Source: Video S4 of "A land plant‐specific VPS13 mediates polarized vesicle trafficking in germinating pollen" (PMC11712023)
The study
The authors screened Arabidopsis thaliana for mutants defective in early steps after pollination, found the gene AtVPS13a, and study where its protein goes and what it does in pollen.

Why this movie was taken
To follow AtVPS13a and calcium together in the same living pollen grain in vitro. The plants carry Venus fused to AtVPS13a at its own genomic locus (gene targeting) and the calcium sensor R-GECO1 (brighter when calcium rises). Grains are in liquid germination medium with epibrassinolide, imaged by confocal microscopy. Three panels show the same field: left AtVPS13a:Venus, middle R-GECO1, right bright field. Both fluorescence panels are in an intensity colour scale (no key given; apparently black/purple low, red/white high), so colours are not the dyes' own colours. Yellow arrows mark a site at the edge of the central grain. The printed clock runs from 00:00 to 59:30 min, about 30 s per frame. No scale bar is visible in the frames shown.

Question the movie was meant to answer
How do the AtVPS13a and calcium signals change over time and space in the grain, and how do they relate to each other and to any change at the cell wall?

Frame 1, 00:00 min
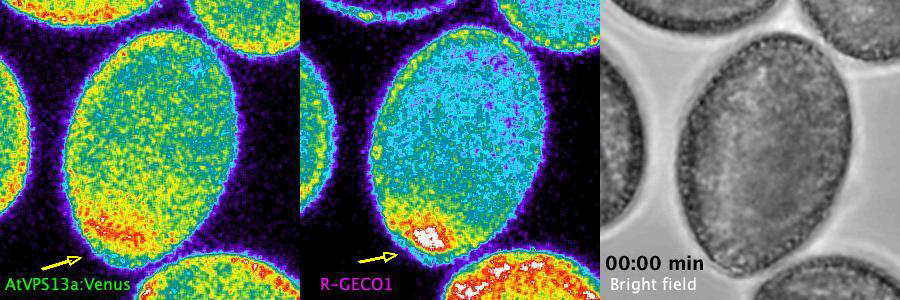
The vegetative cell of an Arabidopsis pollen grain is preparing to grow a pollen tube. This large cell encloses the sperm cells and is itself enclosed by a tough exine over an inner intine, interrupted by three apertures. After hydration, a grain normally picks one site, raises cytosolic calcium there and directs secretory vesicles to it, building new wall before a tube emerges. VPS13 proteins in yeast and animals bridge membranes at contact sites and move lipids in bulk, so AtVPS13a could plausibly support membrane supply or secretion. Venus at the native locus reports where that protein is, while R-GECO1 reports calcium, testing whether the two rise together and whether the wall responds.

The grain is already polarized. R-GECO1 peaks in a compact patch inside the pole marked by the arrow and falls off toward the opposite end. AtVPS13a is enriched at the same pole, but more broadly and weakly, with much of it still spread through the cytoplasm. Because R-GECO1 is read as intensity alone, locally denser cytoplasm could add to both signals, though the steeper R-GECO1 peak favours a real calcium rise. A dim margin separates the calcium patch from the grain's edge, possibly wall already thickening there. No tube has emerged.

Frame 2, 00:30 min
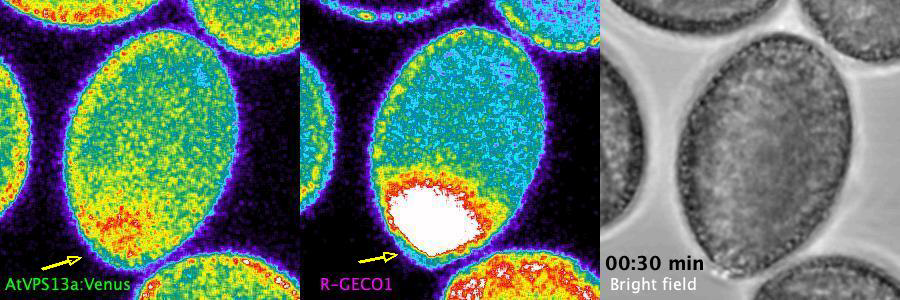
The vegetative cell fires a strong calcium surge at its chosen pole. Within 30 s, the small R-GECO1 peak grows into a saturated domain filling much of the arrowed end, with a steep front facing the grain's interior. The rest of the cytoplasm brightens only slightly, so calcium is probably entering or being released near this pole faster than buffers and pumps can clear it, while they still limit its spread. Plasma-membrane channels are a likely source, but internal stores could contribute.

AtVPS13a stays enriched at the same pole, its patch slightly more diffuse, without a comparable rise. This mismatch argues against denser cytoplasm as the cause of the calcium signal, and shows that the surge does not immediately draw in much more AtVPS13a. The calcium signal now reaches closer to the grain's edge, so part of the dim margin I suggested was wall was probably lower-calcium cytoplasm. No tube or clear wall change is visible.

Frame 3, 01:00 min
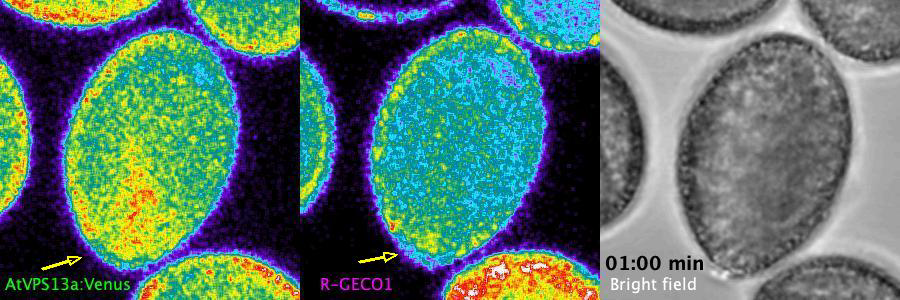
The vegetative cell ends its calcium surge within 30 s, as the excess leaves the pole and partly spreads through the grain. R-GECO1 falls from saturation to only slightly above the rest of the cytoplasm, leaving a faint rim of signal and small bright spots along the arrowed pole, while the interior stays raised and the opposite end is brighter than before the surge. Influx or release must therefore have stopped; diffusion carries some calcium away from the pole while buffers and pumps, probably at the plasma membrane, ER and vacuole, take up the rest. This makes the surge a discrete transient. The patch in the first frame, which I took as established calcium polarity, may have been part of the same event.

AtVPS13a loosens at the pole but does not collapse as calcium does. It stays enriched in this half of the grain, with its densest zone now stretching from near the pole toward the middle as an irregular streak. Cytoplasmic streaming carrying AtVPS13a-bearing membranes could explain this, perhaps with calcium altering actin, though one interval cannot show cause or tell whether high calcium is needed to hold the protein here. No tube or clear wall change is visible.

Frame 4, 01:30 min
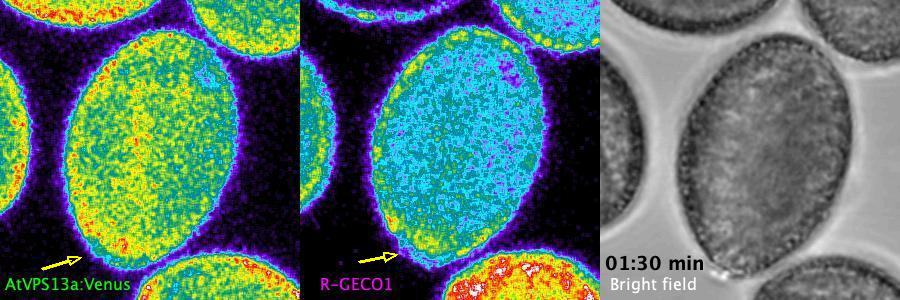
The vegetative cell continues to recover from its calcium surge, and AtVPS13a now disperses from the pole. R-GECO1 falls further throughout the interior, more slowly than at the pole in the previous interval, as expected if pumps are clearing the last excess calcium. The arrowed pole stays slightly above the rest, so a weak calcium bias may remain. The beaded rim along the flank hardly dims with the interior, so part of the rim I read as calcium may be pollen-wall autofluorescence.

AtVPS13a's dense streak near the pole thins into a broader band reaching toward the opposite end, with only small spots left beside the arrow. Its signal elsewhere does not drop similarly and rises at the opposite end, which favours redistribution, probably by streaming, over loss. Its polar enrichment therefore fades too, but lags the calcium fall. Neither a tube nor a clear wall change is visible.

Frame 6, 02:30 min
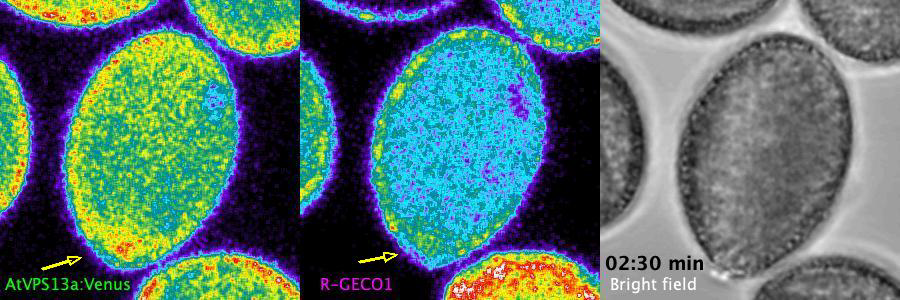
The vegetative cell gathers AtVPS13a back at its arrowed pole while its calcium finishes falling. By 02:00 the protein's streak through the middle of the grain has largely dissolved and a patch is forming just inside the pole; by 02:30 this patch is denser and more compact. R-GECO1 moves the opposite way, its residual polar signal fading to only slightly above the interior. AtVPS13a can therefore re-accumulate without a simultaneous calcium rise detectable here, so the dispersal I described at 01:30 was a temporary excursion, not a loss of polarity following calcium down. The pole probably keeps a positional cue, such as polarized actin or membrane-bound signalling, that recaptures AtVPS13a-bearing membranes from streaming cytoplasm. A delayed effect of the earlier surge, or preparation for another, remains possible.

A small region on the far flank excludes both reporters, as a vacuole might, and argues against uniform cytoplasm there. The polar margin stays dim in both channels, with no tube or clear wall thickening.

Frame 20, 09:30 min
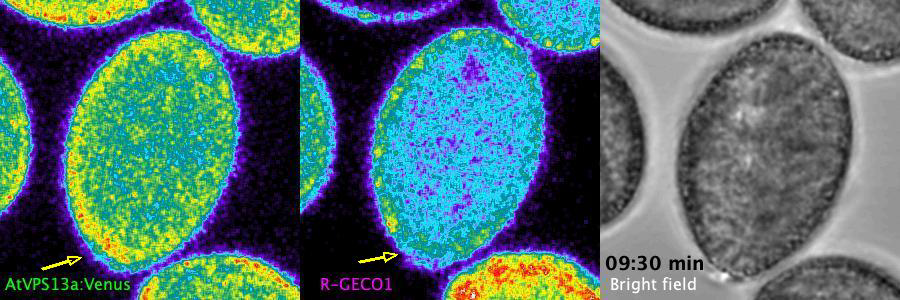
The vegetative cell keeps calcium low while it first builds up AtVPS13a at the pole and then partly releases it. The polar AtVPS13a patch strengthens until about 04:00-04:30, is still dense at 06:00, loosens from about 07:00, and by 09:30 survives mainly as a thinner band along the cortex beside the arrow. R-GECO1 shows a slight polar rise at 03:00-03:30, then settles with the interior, with no second surge. Sustained high calcium is therefore not needed to gather or keep AtVPS13a here; shifting actin or membrane traffic probably governs its gathering and release.

The beaded rim beside the pole keeps its brightness as interior calcium falls, supporting exine autofluorescence, and its gap at the pole fits an aperture. The R-GECO1-poor zone on the far flank disappears, and another is near the opposite end by 09:30. With the coarser, shifting bright-field texture, this suggests moving organelles or vacuoles. The dim polar margin has not widened, and AtVPS13a still reaches almost to the grain's edge, so there is no sign of wall thickening and no tube.

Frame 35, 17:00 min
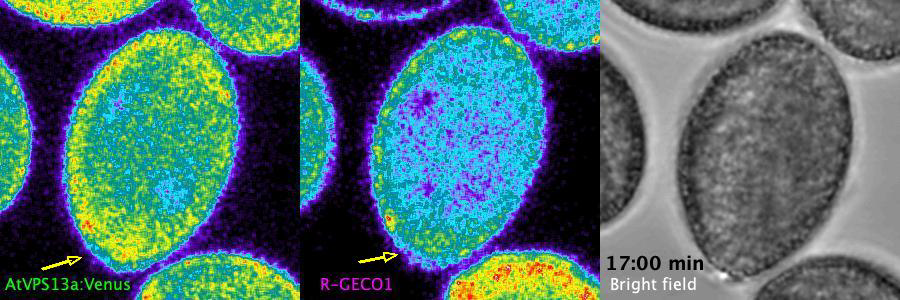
The vegetative cell gathers AtVPS13a modestly at its arrowed pole once more, then lets it spread, while calcium there makes only a brief, small rise. The patch rebuilds by 11:00, is broadest around 12:00-13:00, and loosens from 14:30 into a diffuse cap that still marks the pole at 17:00. Repeated gathering and release suggests a lasting polar cue competing with streaming, probably through actin-guided membrane traffic. R-GECO1 lifts at the pole from 12:00, peaks at 12:30 and is back down at 13:00, then drifts up weakly from 16:00. The 12:30 flicker has no matching AtVPS13a change and fades within a minute, so organelle-free cytoplasm is an unlikely cause; it is probably a small calcium transient that failed to grow into a surge.

The reporter-poor zone near the opposite end enlarges by 13:00, then travels along the arrow-side flank. AtVPS13a is reduced there too, so this is a moving body, not a local calcium dip: a vacuole, or possibly the sperm cells, if they express little of either reporter. A second AtVPS13a-poor area appears deeper in the grain by 17:00. The interior is still being stirred, with no tube or clear wall thickening.

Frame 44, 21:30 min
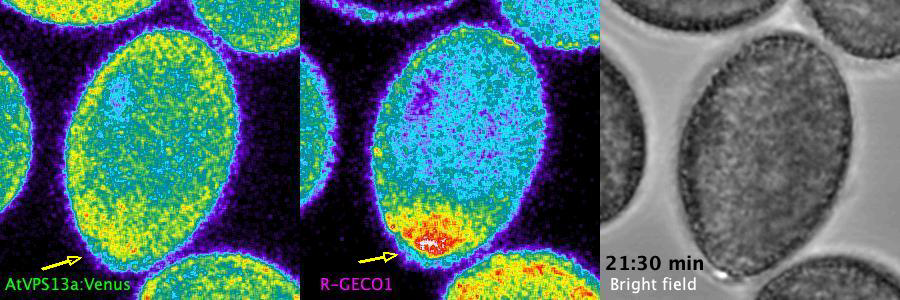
The vegetative cell fires a second calcium surge at the same pole, about 21 minutes after the first, following several smaller local rises. R-GECO1 lifts there for about 30 s at 17:30, slightly again at 19:00-19:30 and more at 20:30-21:00, then climbs within 30 s to near saturation just inside the pole, fading steeply toward an interior that barely changes. Small rises that fail before one tips into rapid entry or release suggest a threshold, perhaps calcium-triggered opening of channels, although this is a guess. Return to the same site shows that the pole's calcium machinery was never fully silent between surges.

AtVPS13a was already there: its broad cap is modestly enriched throughout, slightly more from about 19:30, and does not brighten with calcium, so denser cytoplasm cannot explain the surge. Its gathering around 04:00-04:30 was about as strong and brought no surge, so gathering alone is not a sufficient trigger.

One reporter-poor body persists on the arrow-side flank, while the deeper AtVPS13a-poor area disperses or leaves the focal plane. No tube or clear wall thickening has appeared.

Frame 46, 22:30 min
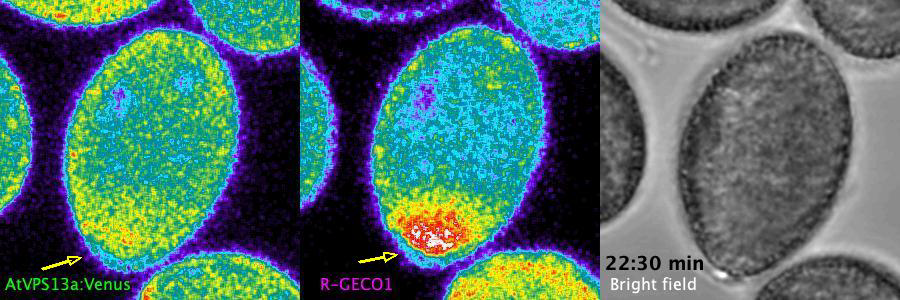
The vegetative cell sustains its second calcium surge and then enlarges it. R-GECO1 holds its peak just inside the pole at 22:00, perhaps slightly weaker, then the near-saturated domain broadens and pushes deeper by 22:30, while the interior rises only slightly. Entry or release therefore still outpaces clearance a minute after onset, unlike the first surge, which had collapsed within 30 s of its recorded peak. AtVPS13a keeps its broad, modest polar cap without a matching increase, so calcium has not yet drawn in detectably more.

Near the opposite end, a spot poor in AtVPS13a appears by 22:30 where R-GECO1 is locally raised. This is probably the vegetative nucleus, which could admit the small sensor while excluding the very large VPS13 fusion. The arrow-side body excludes both reporters, so it is something different, such as a vacuole or sperm cells. A dim margin still caps the pole, but neither wall thickening nor a tube is evident.

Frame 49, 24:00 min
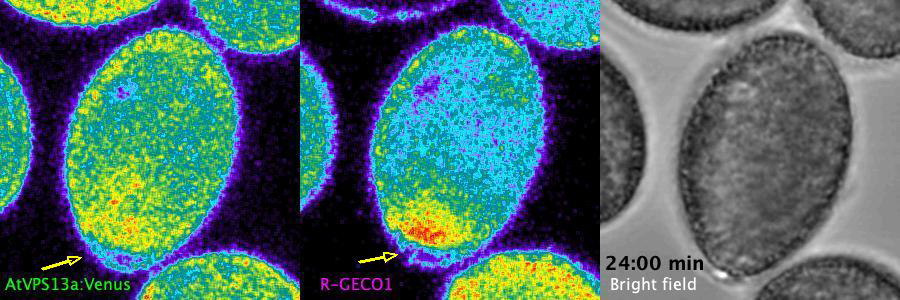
The vegetative cell suddenly draws its cytoplasm back from the wall at the pole while its second calcium surge winds down and AtVPS13a gathers there. Between 22:30 and 24:00 a dim, sharply bounded cap opens in both channels beneath a grain edge that does not move, reaching about 7% of the grain's length. AtVPS13a rises behind it, so lower calcium or missing AtVPS13a alone cannot explain it. In other Arabidopsis grains callose, pectin and cellulose accumulate at the germination site before the tube emerges [PMC5225640], so a burst of secreted wall material is plausible; local withdrawal of the protoplast could also open such a space, and no wall marker tells them apart.

R-GECO1's saturated core shrinks by 23:00 and is gone by 23:30, but a compact, clearly raised domain remains at 24:00 as the interior dims. Some calcium supply therefore persists, unlike the near-complete collapse after the first surge. AtVPS13a strengthens from 23:30 and reaches inward as a broad wedge. This opposite trend fits a delayed response to calcium, although earlier gatherings without a surge mean streaming or actin could do the same.

The AtVPS13a-poor, R-GECO1-raised region is clearest at 22:30-23:00, then fades in both channels, consistent with a nucleus drifting out of focus. No tube has emerged.

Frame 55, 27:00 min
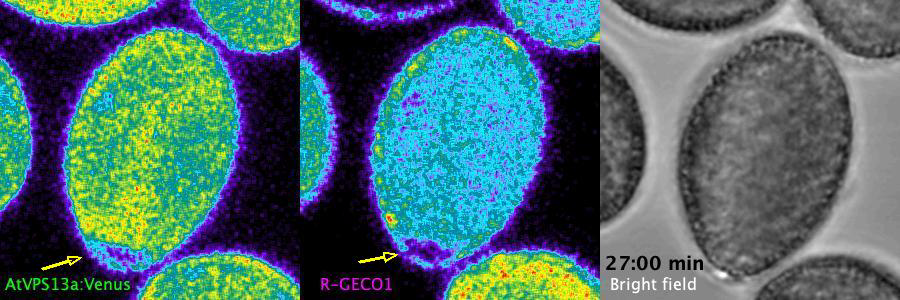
The vegetative cell keeps deepening the dim cap at its pole until about 26:00, then stops as its second calcium surge ends and AtVPS13a leaves. The cytoplasm's edge moves further inward and flattens until the cap spans nearly a tenth of the grain's length, while the outer edge stays in place; it does not advance during the next minute. The cap stays dark in both channels after calcium has fallen, which fits wall material added probably at the aperture, although withdrawn cytoplasm leaving a fluid-filled space remains possible.

R-GECO1 is still high at 24:30, narrows to a shallow band beneath the cap that remains clearly raised at 26:00, then falls to near rest by 27:00. Calcium supply therefore tapers before shutting off, leaving pumps to clear the rest. One bright R-GECO1 spot persists at the pole's flank, more likely autofluorescent exine at the aperture edge than calcium.

AtVPS13a stays dense at the pole until about 26:00, then stretches into a streak through mid-grain, as after the first surge. Calcium may loosen its retention or alter actin, but its earlier release without a surge shows that calcium is not required. No tube has emerged.

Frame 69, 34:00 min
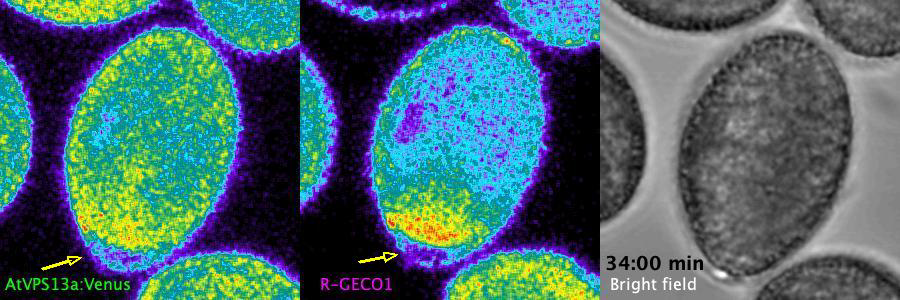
The vegetative cell now fires calcium in quick succession from the same pole. After a quiet spell, R-GECO1 is barely raised there at 29:30, near saturation by 30:30, and drops by 31:00 to an intermediate level that holds until about 32:30; it dips at 33:00 without reaching rest and is high again at 34:00. Onsets have shortened from about 21 to 9 to under 4 minutes apart, so the entry or release machinery probably recovers faster or sits closer to threshold, although these last two peaks may belong to one prolonged surge. The rest of the interior stays low, so the rises remain local.

AtVPS13a's mid-grain streak spreads out by 28:00, and the protein again stands out at the pole by 29:30, ahead of the clear calcium rise. It then stays there through the trough, reaching inward as a wedge at 33:00. It therefore neither waits for this surge nor follows each pulse, though repeated surges could help retain it.

The dim polar cap persists without widening, so the cytoplasm's inward step is not repeated with every surge. The arrow-side reporter-poor body reappears and enlarges, perhaps a vacuole moving into focus. No tube has emerged.

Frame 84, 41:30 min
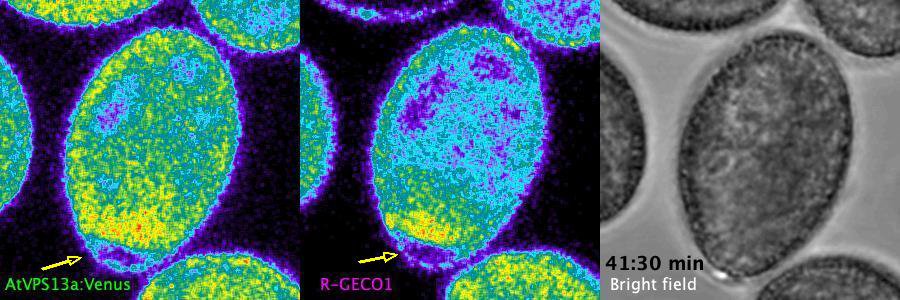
The vegetative cell completes one calcium surge and fires another at the same pole, and late in it the dim cap begins to deepen again. R-GECO1 is still high at 35:00, near rest by 36:30 and slightly raised at 38:00; it then nears saturation by 39:00, dips at 39:30, is strong at 40:00-41:00 and is falling at 41:30. Surges now recur roughly every 4-5 minutes, with flicker inside them, so the shortening of the gap I described has not continued. Between them, one flank spot stays bright, supporting exine autofluorescence.

AtVPS13a loosens by 36:00, collects as a thin band beneath the polar margin by 37:00 while calcium is at rest, strengthens only from 40:00 and is densest at 41:30 as calcium falls. The band shows that a resting cue suffices for some gathering, while the later lag, also seen after the second surge, fits calcium promoting delayed membrane delivery or AtVPS13a retention, though a shared upstream rhythm could drive both.

The cap keeps its depth until about 40:30, then its flat cytoplasmic edge starts moving inward by 41:00-41:30, just where AtVPS13a is densest. This fits new wall material or a local retreat of the protoplast. A second reporter-poor body appears near the opposite end by 39:00, so these could be vacuoles or the two sperm cells. No tube has emerged.

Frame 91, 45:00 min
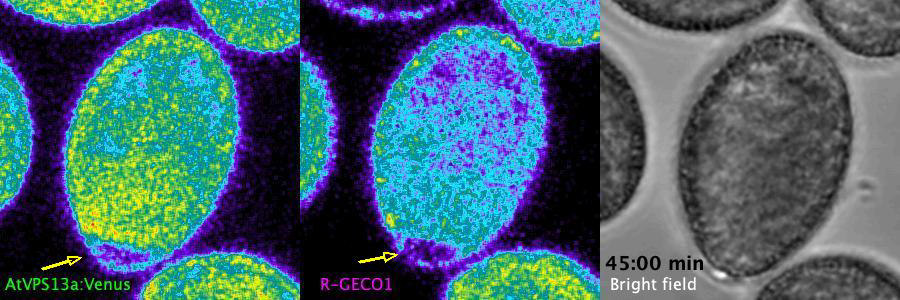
The vegetative cell prolongs its latest calcium surge with short rebounds, deepens the cap at its pole, then shuts calcium down, and AtVPS13a loosens shortly afterward. R-GECO1 climbs again at 42:00, dips at 42:30 and recovers at 43:00 before nearing rest by 44:00. The fall I saw at 41:30 was therefore a dip within a surge, and a 4-5 minute spacing describes the surges but misses faster pulses that 30 s sampling may barely resolve. Calcium entry or release probably flickers on before stopping, leaving pumps to clear the rest.

AtVPS13a reaches its strongest polar enrichment at 42:00-43:00 and stays dense beneath the pole through 44:00, when calcium is already low, then spreads inward as a diffuse cap by 45:00. This lag of one to two minutes again suggests slower membrane trafficking or retention, rather than direct tracking of calcium.

The cap's inner edge moves further inward until about 43:00, then holds, so it now spans about a tenth of the grain's length. It remains far dimmer than resting cytoplasm in R-GECO1 and sharply bounded in both channels, which low calcium alone cannot easily explain. A second inward step while AtVPS13a is densest supports secretion of wall material there, though not as direct proof. The reporter-poor bodies become less distinct, and no tube has emerged.

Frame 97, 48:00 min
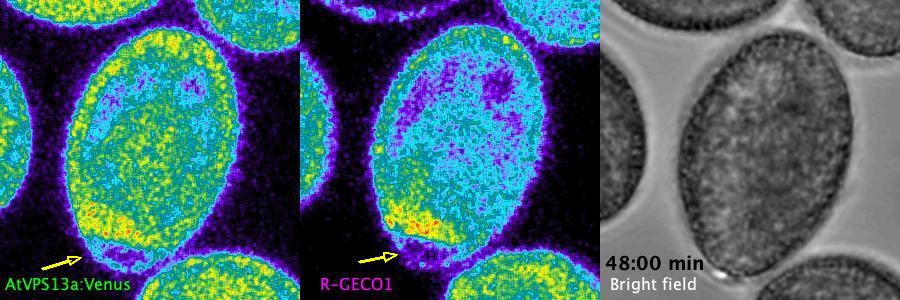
The vegetative cell fires another calcium surge at its pole, and this time AtVPS13a clearly gathers after it. R-GECO1 rises from 45:30 as a shallow band directly beneath the polar cap, reaches near saturation by 47:00, then deepens and shifts toward the arrow-side flank before easing slightly at 48:00. Starting along the cytoplasmic edge favours entry through plasma-membrane channels, although cortical ER could also release calcium there.

AtVPS13a is meanwhile still dispersing through mid-grain, leaving only a thin band under the cap at 46:30-47:00. It starts regathering at 47:30 and forms a dense patch by 48:00, on the same flank as the calcium. This lag of about a minute, with matching position, strengthens the case for calcium promoting its delivery or capture, though earlier gatherings without a surge show another cue can suffice.

The cap stays dim and sharply bounded, consistent with wall but not clearly thicker. Two reporter-poor bodies sharpen toward the opposite end, probably vacuoles or sperm cells. No tube has emerged.

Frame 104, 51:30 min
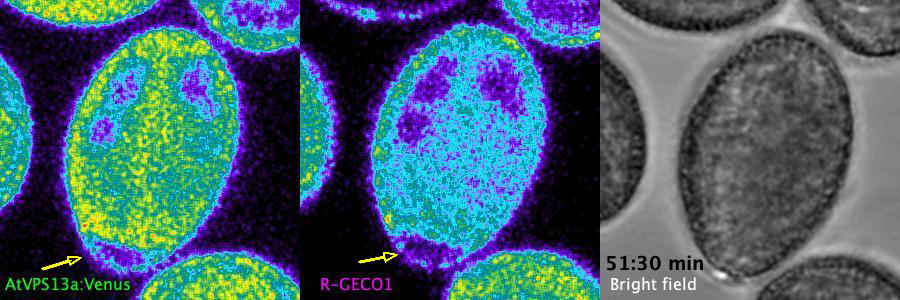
The vegetative cell ends this calcium surge, holds AtVPS13a at the pole for a little longer, and then releases it into the grain's interior. R-GECO1 stays near saturation until 49:00, is about halfway down at 50:00 and is at rest by 51:30. Calcium entry or release has therefore probably shut off, leaving pumps to clear the excess. The bright flank spot remains, as expected for exine autofluorescence.

AtVPS13a becomes densest under the cap at 49:30-50:00, when calcium is already falling. It then stretches inward from 50:30 into an axial streak that reaches the opposite end by 51:30, with a remnant beside the arrow. Similar streaks followed the first two surges, so AtVPS13a-bearing membranes probably leave along streaming lanes, perhaps on actin, once calcium-promoted retention fades.

Three separate bodies now exclude both reporters, so the two sperm cells alone cannot explain them; at least one is probably a vacuole. The polar cap stays dim and sharply bounded without lasting thickening, and no tube has emerged.

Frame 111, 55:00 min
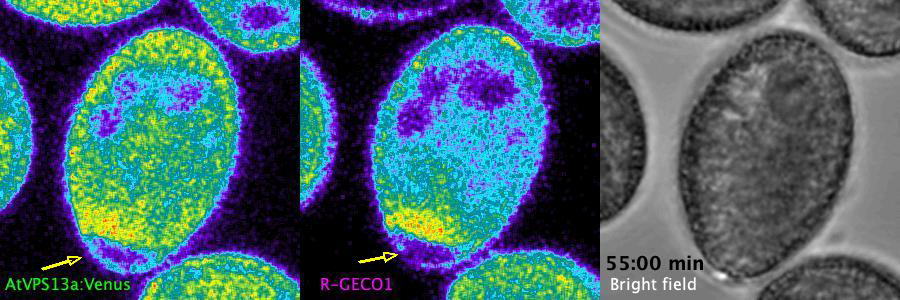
The vegetative cell fires another calcium surge, and AtVPS13a again gathers after it on the same side of the pole. R-GECO1 builds from 52:30 as a shallow band beneath the cap, nears saturation by 54:00, dips at 54:30 and rebounds by 55:00, strongest toward the arrow-side flank. This repeated start at the cytoplasmic edge again favours plasma-membrane entry, while the dip suggests flickering supply.

AtVPS13a's axial streak dissolves by about 53:00, leaving it diffuse and enriched at the opposite end. It regathers only at 54:30 and is dense on the calcium-rich flank by 55:00. This second clear lag supports calcium promoting its delivery or capture, although a shared rhythm remains possible.

The two arrow-side reporter-poor bodies repeatedly appear joined in R-GECO1, so my count of three separate bodies was too firm: they may be lobes of one vacuole, or paired sperm cells. The cap stays dim without clear thickening, and no tube has emerged.

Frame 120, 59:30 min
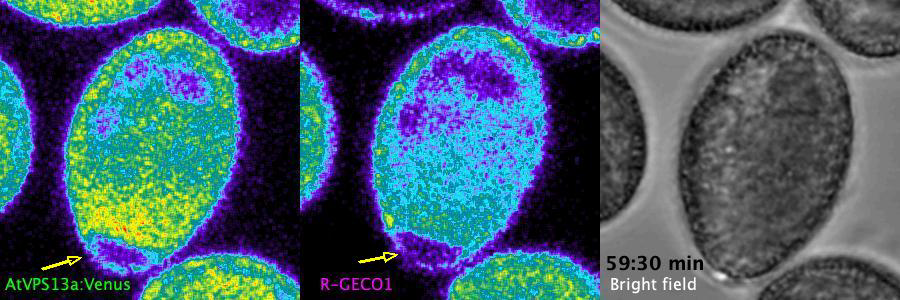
The vegetative cell prolongs its last recorded calcium surge with one more rebound, deepens the polar cap again, then lets calcium fall, while AtVPS13a outlasts it. R-GECO1 weakens by 56:30, peaks again at 57:00, shrinks at 58:00, drops from 59:00 and nears rest at 59:30, so calcium supply probably flickers before stopping and pumps clear the remainder within about a minute.

AtVPS13a strengthens beneath the cap through the dip and is densest around 58:00-58:30, then looks slightly broader and looser by 59:30 but remains clearly enriched. It seems to smooth over brief calcium changes, as expected if slower membrane delivery or retention links the two. Earlier gatherings without surges still mean calcium is not its only cue.

The cap's inner edge moves inward once more between about 56:00 and 58:30, again while AtVPS13a is dense, so the cap now spans more than a tenth of the grain's length. It stays dim and sharply bounded at both high and low calcium, supporting local wall deposition where AtVPS13a repeatedly gathers, although no wall marker separates this from retreat of the protoplast. The reporter-poor bodies persist near the opposite end, their identity unresolved. The recording ends with the pole still marked by AtVPS13a and no tube emerged.

